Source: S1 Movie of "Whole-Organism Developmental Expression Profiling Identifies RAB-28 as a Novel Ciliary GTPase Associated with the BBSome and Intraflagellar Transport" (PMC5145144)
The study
The authors look for new cilium-associated proteins in the nematode C. elegans, then study one of them, the small GTPase RAB-28, in the cilia of living sensory neurons.

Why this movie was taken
To compare GFP-tagged RAB-28 forms in phasmid (tail) cilia of immobilised worms. Greyscale shows GFP::RAB-28, expressed from the rab-28 promoter. Six panels. Top row, normal (WT) RAB-28: wild type worms, che-11(e1810) (mutant for an intraflagellar transport, IFT, component) and bbs-8(nx77) (mutant for a subunit of the BBSome, an IFT-associated complex). Bottom row: T49N (predicted GDP-locked, inactive) in wild type; Q95L (predicted GTP-locked, active) in wild type; Q95L in bbs-8(nx77). Labels: BB, basal body; cil, ciliary axonemes. Yellow text is the authors' own annotation. Taken at 4 frames per second, played at 7 (1.75x real time); many file frames are duplicates. No clock. Scale bars 2 µm.

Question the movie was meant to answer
How is each RAB-28 form distributed in the cilia and at their base, and does its signal move along the cilia in each background?

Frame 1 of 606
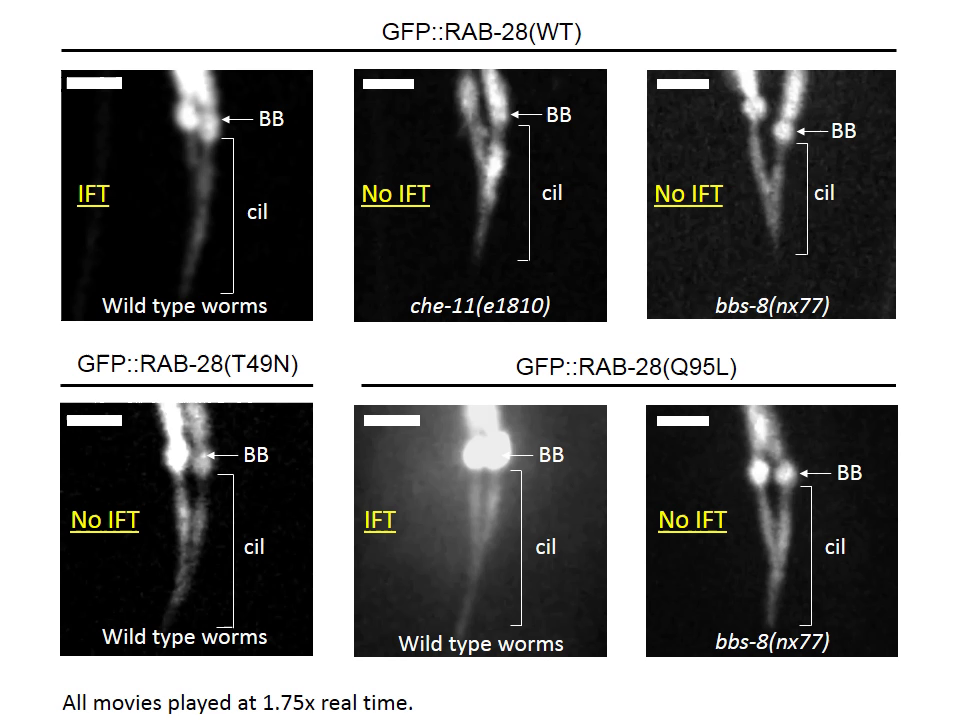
The phasmid neurons, probably PHA and PHB, each end a tail dendrite in a sensory cilium, and the paired cilia converge as they run distally from their basal bodies. In worm cilia generally, kinesin-2 motors carry IFT trains toward the tip and dynein returns them; CHE-11 belongs to the IFT-A complex, and the BBSome helps hold trains together and couples membrane cargo to them. RAB-28 is a GTPase, so the experiment asks whether its nucleotide state and an intact IFT-BBSome system decide if it gathers at the ciliary base and rides the trains.

At the start, every form reaches the dendrite ending, the base and the axonemes, so neither mutation excludes RAB-28 from cilia. Q95L in wild type is the most polarised: it saturates the base, and the dendrite just behind it, over faint axonemes. Active RAB-28 may therefore concentrate at the periciliary membrane, although saturation hides any step between dendrite and base. In bbs-8 worms, Q95L bases are smaller and the axonemes relatively brighter, as expected if the BBSome supports that enrichment. T49N fills its axonemes fairly strongly, most of all proximally. One che-11 axoneme has a bright swelling in its proximal half, about 1.3–2.4 µm beyond the base, probably material stalled by poor retrograde return; IFT-associated proteins are known to accumulate in che-11 cilia (PMC2991253). Display scaling may differ between panels, so only contrast within a panel is informative, and one frame cannot show transport.

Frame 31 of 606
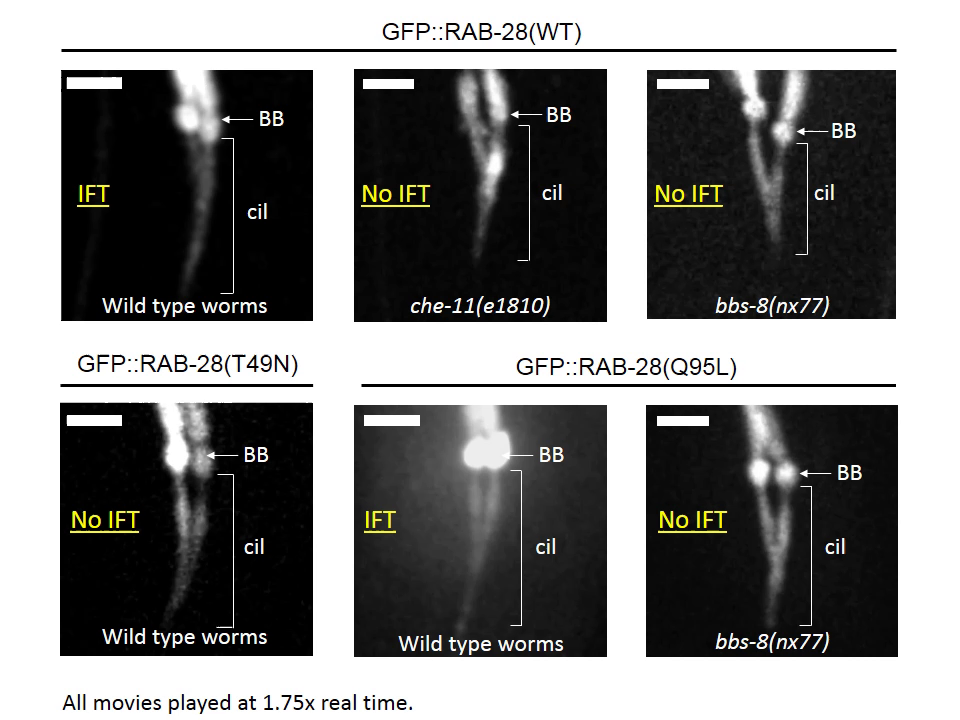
In wild-type neurons, normal RAB-28 rides outward along the axoneme. A bead moves about 1 µm down the distal shaft at about 0.8 µm/s, and a second sets out from the bright proximal stretch late in the interval. That steady, directed step from one acquisition to the next is what a kinesin-2-driven IFT train would produce, and the speed lies between the roughly 0.75 and 1.2 µm/s measured for worm trains in the middle and distal segments (PMC3112216). Active RAB-28 (Q95L) keeps its saturated pool at the base while its proximal axonemes brighten and fade in patches; none can be followed over this interval, and the haze around them is already dimming, probably by bleaching.

In che-11, the swelling holds its place in the proximal half of one axoneme, which supports a stalled accumulation rather than a travelling train. T49N and both bbs-8 cilia keep their overall distributions; their axonemal graininess flickers without progression. Presence in the cilium therefore does not by itself show that RAB-28 is riding IFT.

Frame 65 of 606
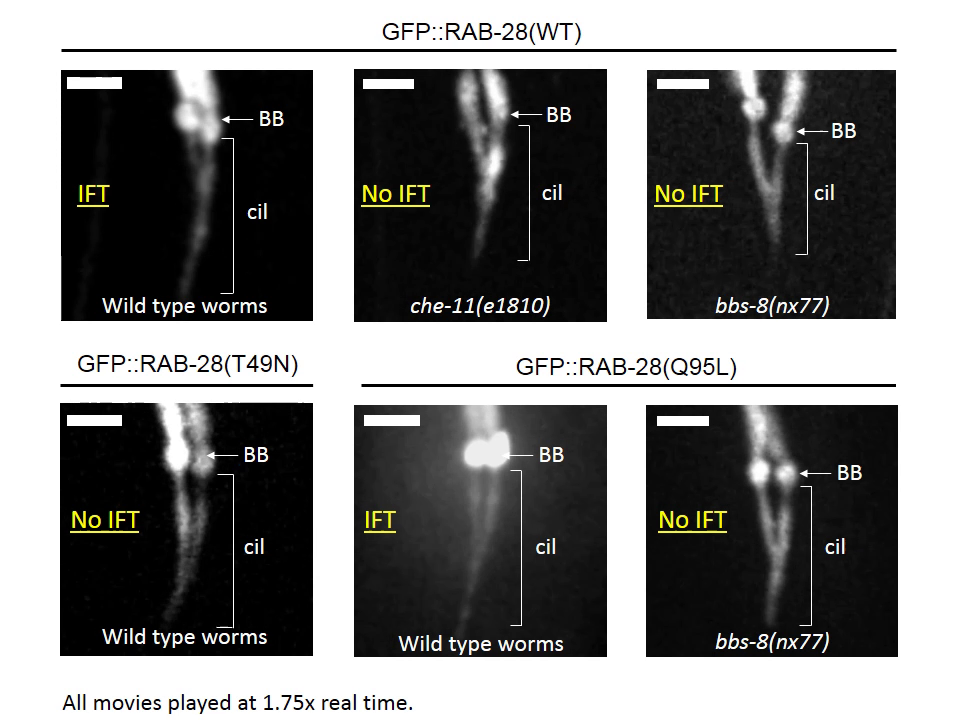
RAB-28 now moves in both directions in wild-type cilia. Normal RAB-28 continues outward as a compact bead that travels about 1.5 µm in this interval at close to 0.8 µm/s, growing sharper against the shaft as it goes, as expected for cargo on an anterograde IFT train. Active RAB-28 (Q95L) shows the opposite movement: a bead near the ciliary tip creeps about 0.5 µm back toward the base at about 0.27 µm/s. That is much slower than the 1.1–1.3 µm/s usual for dynein-driven trains in worm cilia (PMC3112216), so the bead may be moving in short bouts, held back by other membrane contacts, or only loosely coupled to trains; the movie cannot separate these. The saturated base hides any loading there.

In che-11, the accumulation changes in texture but loses almost none of its signal and stays in the same place. T49N and both bbs-8 cilia show only flicker. In most of these shafts a bead as strong as the wild-type one would stand out, so RAB-28 probably occupies them without comparable train-like movement.

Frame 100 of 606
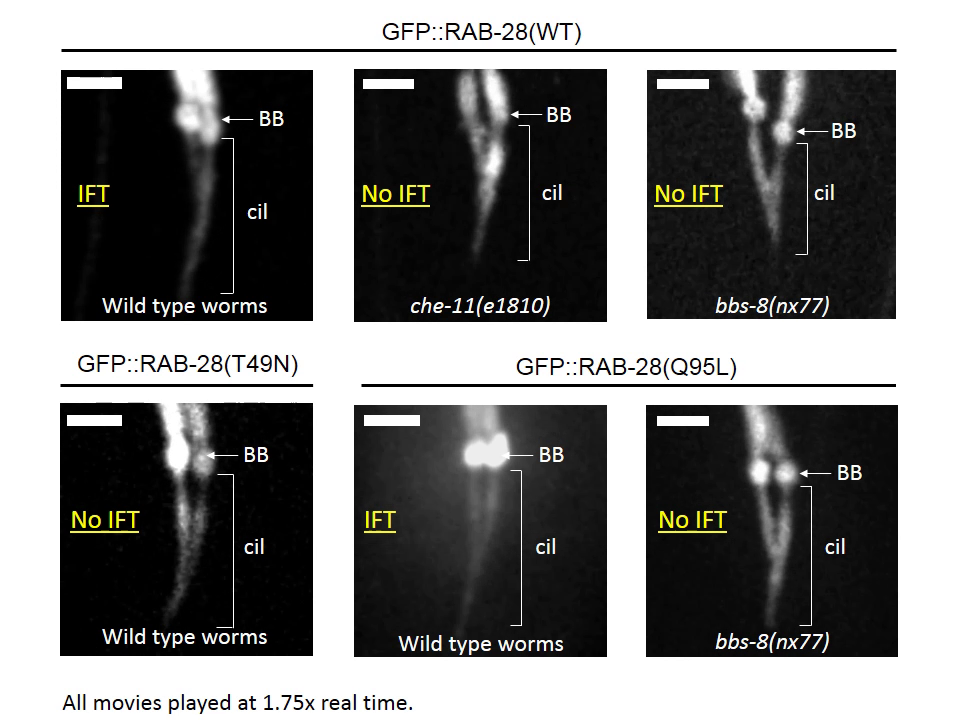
Active RAB-28 (Q95L) travels both ways in the distal cilia of wild-type neurons. The bead I noted near the tip keeps creeping toward the base, another 0.5 µm at just under 0.3 µm/s. Early in the interval a second, fainter patch moves about 0.5 µm the other way at about 0.5 µm/s. Opposite movement in one stretch of shaft cannot come from drift or a focus change, which would shift both together, so it supports bidirectional transport of a small axonemal pool. Most Q95L still sits at the base, while the dendrite behind it begins to fall out of saturation. Normal RAB-28 in wild type carries its outward bead further along the distal shaft, more slowly and less clearly than before, until it can no longer be followed; it may have dispersed there or joined other material.

The che-11 accumulation persists in the same place at nearly the same strength, so stalled material remains the best reading. T49N and both bbs-8 cilia keep their distributions, with only local flicker.

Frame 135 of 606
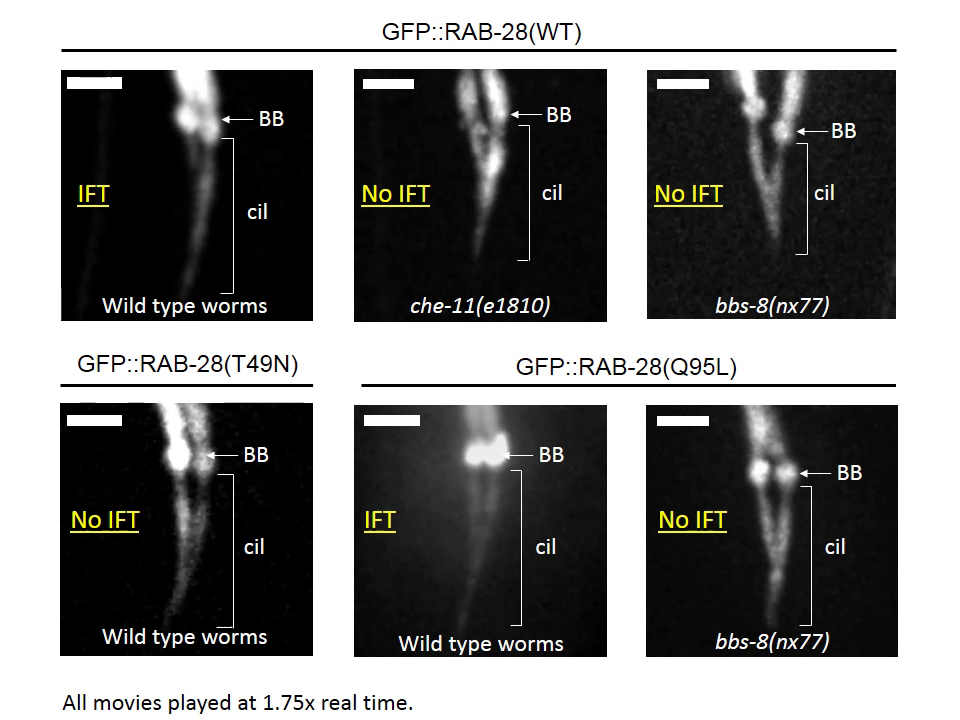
Active RAB-28 (Q95L) keeps moving back toward the base in the wild-type cilium. The same distal bead covers a further 0.6 µm at about 0.29 µm/s, so it has now returned about 1.7 µm without changing speed, while the pool at the base stays put. Such a constant, one-way path over many acquisitions argues against free diffusion and for directed retrograde movement, though still well below normal train speed. Shaft and surrounding haze dim together, so the lower axonemal signal is probably bleaching and not RAB-28 leaving the cilium.

Normal RAB-28 in wild type shows one slow outward patch in the proximal shaft, at about 0.3 µm/s; this is slower than a typical train and could be material released near the base before it joins one. The che-11 accumulation is fixed in place at nearly the same strength, consistent with stalled material. In bbs-8, graininess in the Q95L distal shaft flickers in place, and normal RAB-28 in bbs-8 and T49N keep their distributions.

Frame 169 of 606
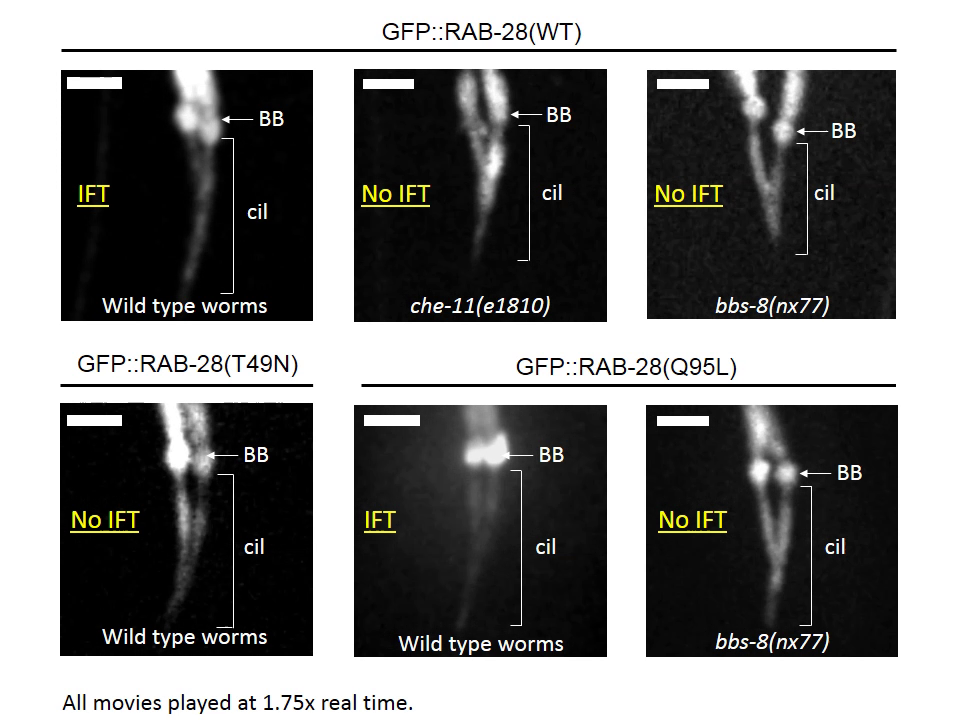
Outward movement dominates in both wild-type panels. Normal RAB-28 sends faint beads along the distal shaft at about 0.8–1 µm/s, the speed of IFT trains, while a brighter patch leaves the proximal shaft at about half that speed. A slower start and a faster distal run would suit trains that pass from kinesin-II to the faster OSM-3, the known arrangement in worm cilia, although these are different beads and not one seen to accelerate. Active RAB-28 (Q95L) also advances: a patch in one proximal axoneme creeps about 0.6 µm outward at about 0.3 µm/s, and a distal one moves toward the tip late in the interval. The saturated area at the base shrinks as the haze declines, which points to continuing bleaching.

In bbs-8, Q95L graininess changes in place without travelling, so it is probably local fluctuation and not cargo on a train. The che-11 accumulation keeps its position, again consistent with stalled material. T49N and normal RAB-28 in bbs-8 occupy the cilium without visible directed movement.

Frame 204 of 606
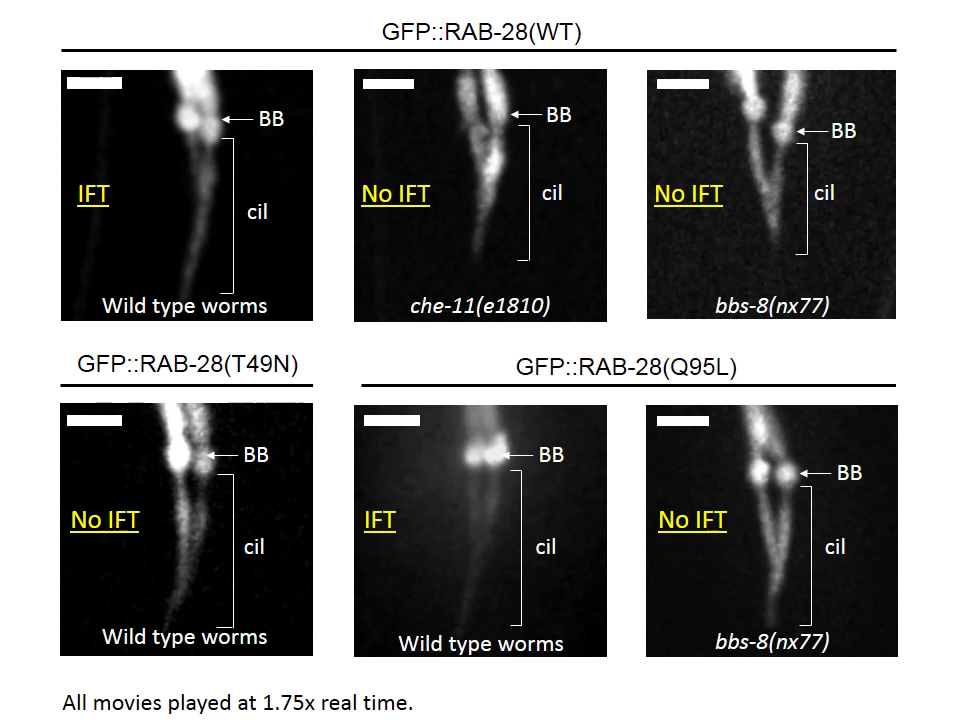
Active RAB-28 (Q95L) in wild-type neurons still sits mostly at the ciliary base, while a small amount keeps moving out along the shaft. A distal patch completes a short run toward the tip early in the interval, at about 0.6 µm/s, and late in it a new bead appears where the two cilia run together and starts outward. The signal at the base continues to fade: the saturated area halves, and the two bases can be told apart by brightness, showing that each cilium holds its own pool. The axonemes and the haze dim too, as they have since the start; the proximal axonemes have lost about half of their early signal. A shared, steady decline is what bleaching predicts, and no loss of RAB-28 from the base needs to be invoked.

Normal RAB-28 in wild type shows shifting beads, but none clear enough here to follow with confidence. The che-11 accumulation stays in place, again fitting stalled material. T49N and both bbs-8 cilia keep their distributions without directed movement.

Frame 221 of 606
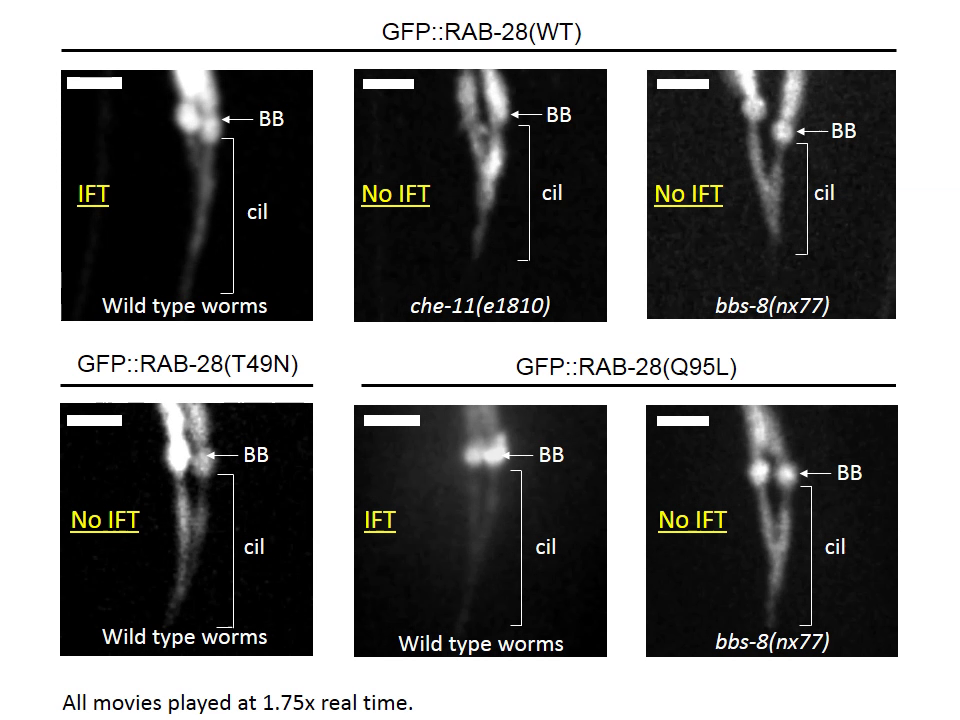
Within about four acquisitions, roughly one second, active RAB-28 (Q95L) in the wild-type cilium advances a little further and then stops. The distal bead moves about 0.2 µm toward the tip, finishing a run at about 0.5 µm/s, and then holds its position before it fades from view. A train that pauses or sheds this cargo in the distal segment would look like this; a focus change could also end the visible run. One proximal axoneme remains brighter than its partner, but it has been so from the beginning and both weaken together, so this difference does not mark a new train. The bases keep their stable pools.

Normal RAB-28 in wild type shows beads that come and go along the shaft; a faint patch may move inward in the proximal part, but it is close to the noise. The che-11 accumulation flickers in texture and stays in place, so the material still looks stalled. T49N and both forms in bbs-8 keep their distributions.

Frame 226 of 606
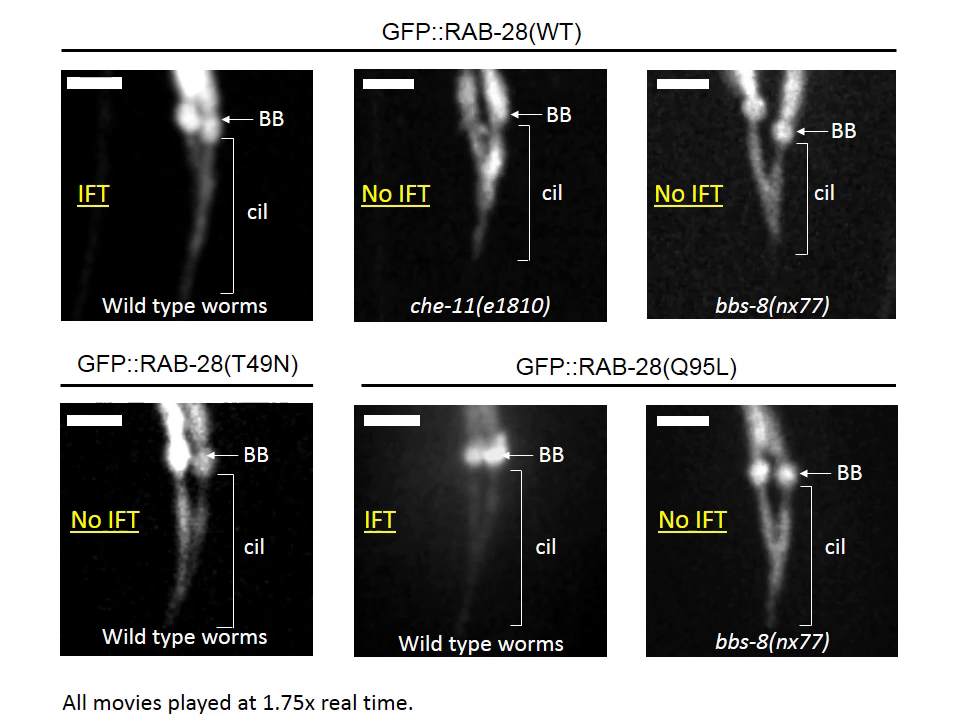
None of the RAB-28 forms can be seen to redistribute here, because the interval repeats a single acquisition almost throughout and therefore holds no new biology. At worm IFT speeds a train would advance only about 0.1–0.3 µm between two acquisitions in any case, so a gap this short could neither support nor weaken transport in the wild-type neurons. Active RAB-28 (Q95L) is seen once more with its pool at both bases and faint axonemes beyond them.

T49N, the che-11 accumulation, normal RAB-28 in wild type and both forms in bbs-8 likewise show the distributions they had at the last acquisition. Their lack of change tells us nothing further about whether RAB-28 is stalled, paused or moving.

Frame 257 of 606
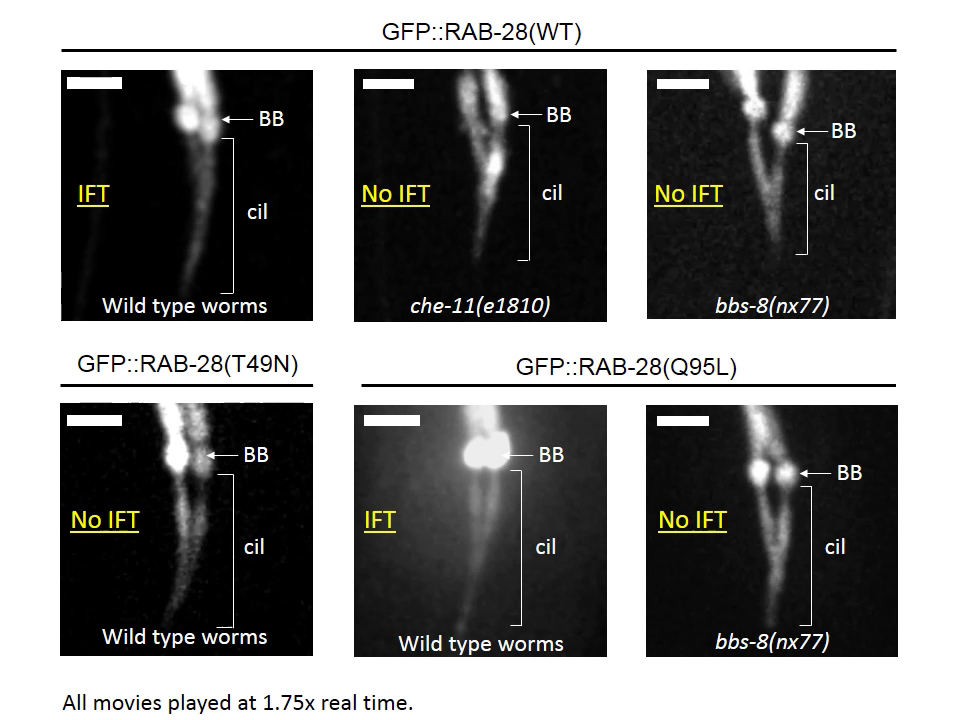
Active RAB-28 (Q95L) in wild-type neurons has not surged back into the cilium: the clip has restarted from its unbleached beginning. Bases, axonemes and surrounding haze brighten in one step, and all six panels return together to the images of the opening acquisitions, which no trafficking, new synthesis or illumination change in separate worms could produce. The contrast between the two ends of the clip supports bleaching as the cause of the earlier dimming.

The cilia therefore repeat what they did at the start. Normal RAB-28 again sends a bead out along the distal shaft at about 0.8 µm/s, with a second one setting out behind it, while Q95L brightens and fades in proximal patches that cannot be followed and keeps its saturated base. The che-11 accumulation again holds its place in the proximal half of one axoneme, and T49N and both bbs-8 cilia show only local flicker. Because this is a replay, none of it counts as a second observation.

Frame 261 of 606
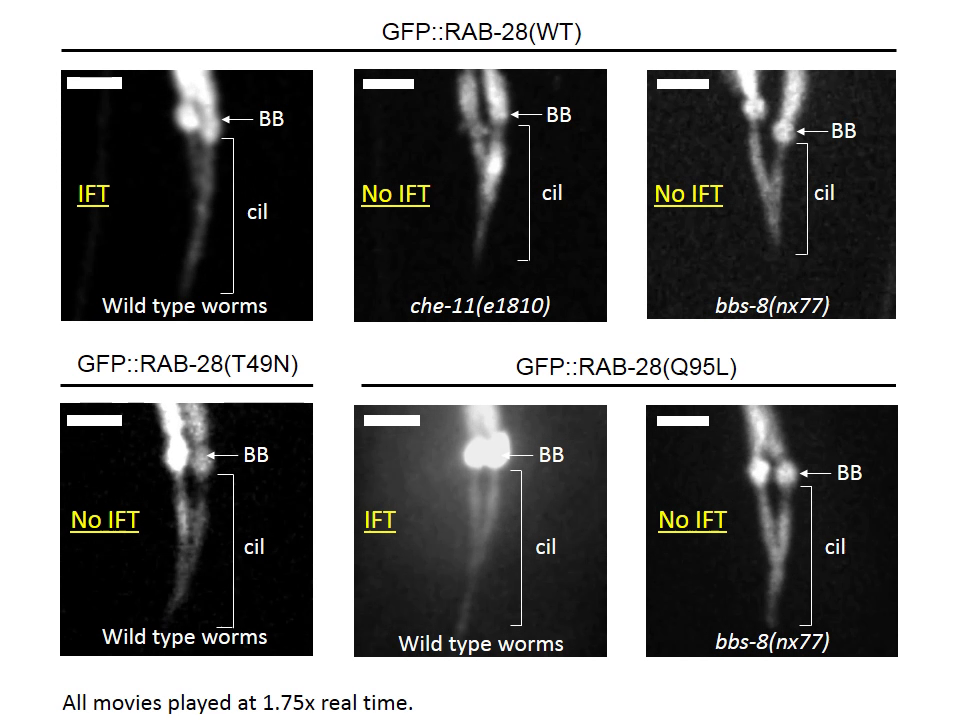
Over what is about one acquisition, the RAB-28 forms change too little for directed movement to be judged, since an IFT train would advance only about 0.1–0.3 µm. This is also still the replay, so the cilia show the same step they made early in the first run. Active RAB-28 (Q95L) in wild-type neurons keeps both bases saturated over faint proximal axonemes. Normal RAB-28 in wild type has its outward bead in the middle of the shaft, in the run I followed earlier.

In che-11 worms, the bright accumulation keeps its position, and the small changes in its outline are probably flicker around a stalled deposit, not transfer between cilia. T49N and both forms in bbs-8 change only in fine graininess, which neither supports nor excludes transport at this timescale.

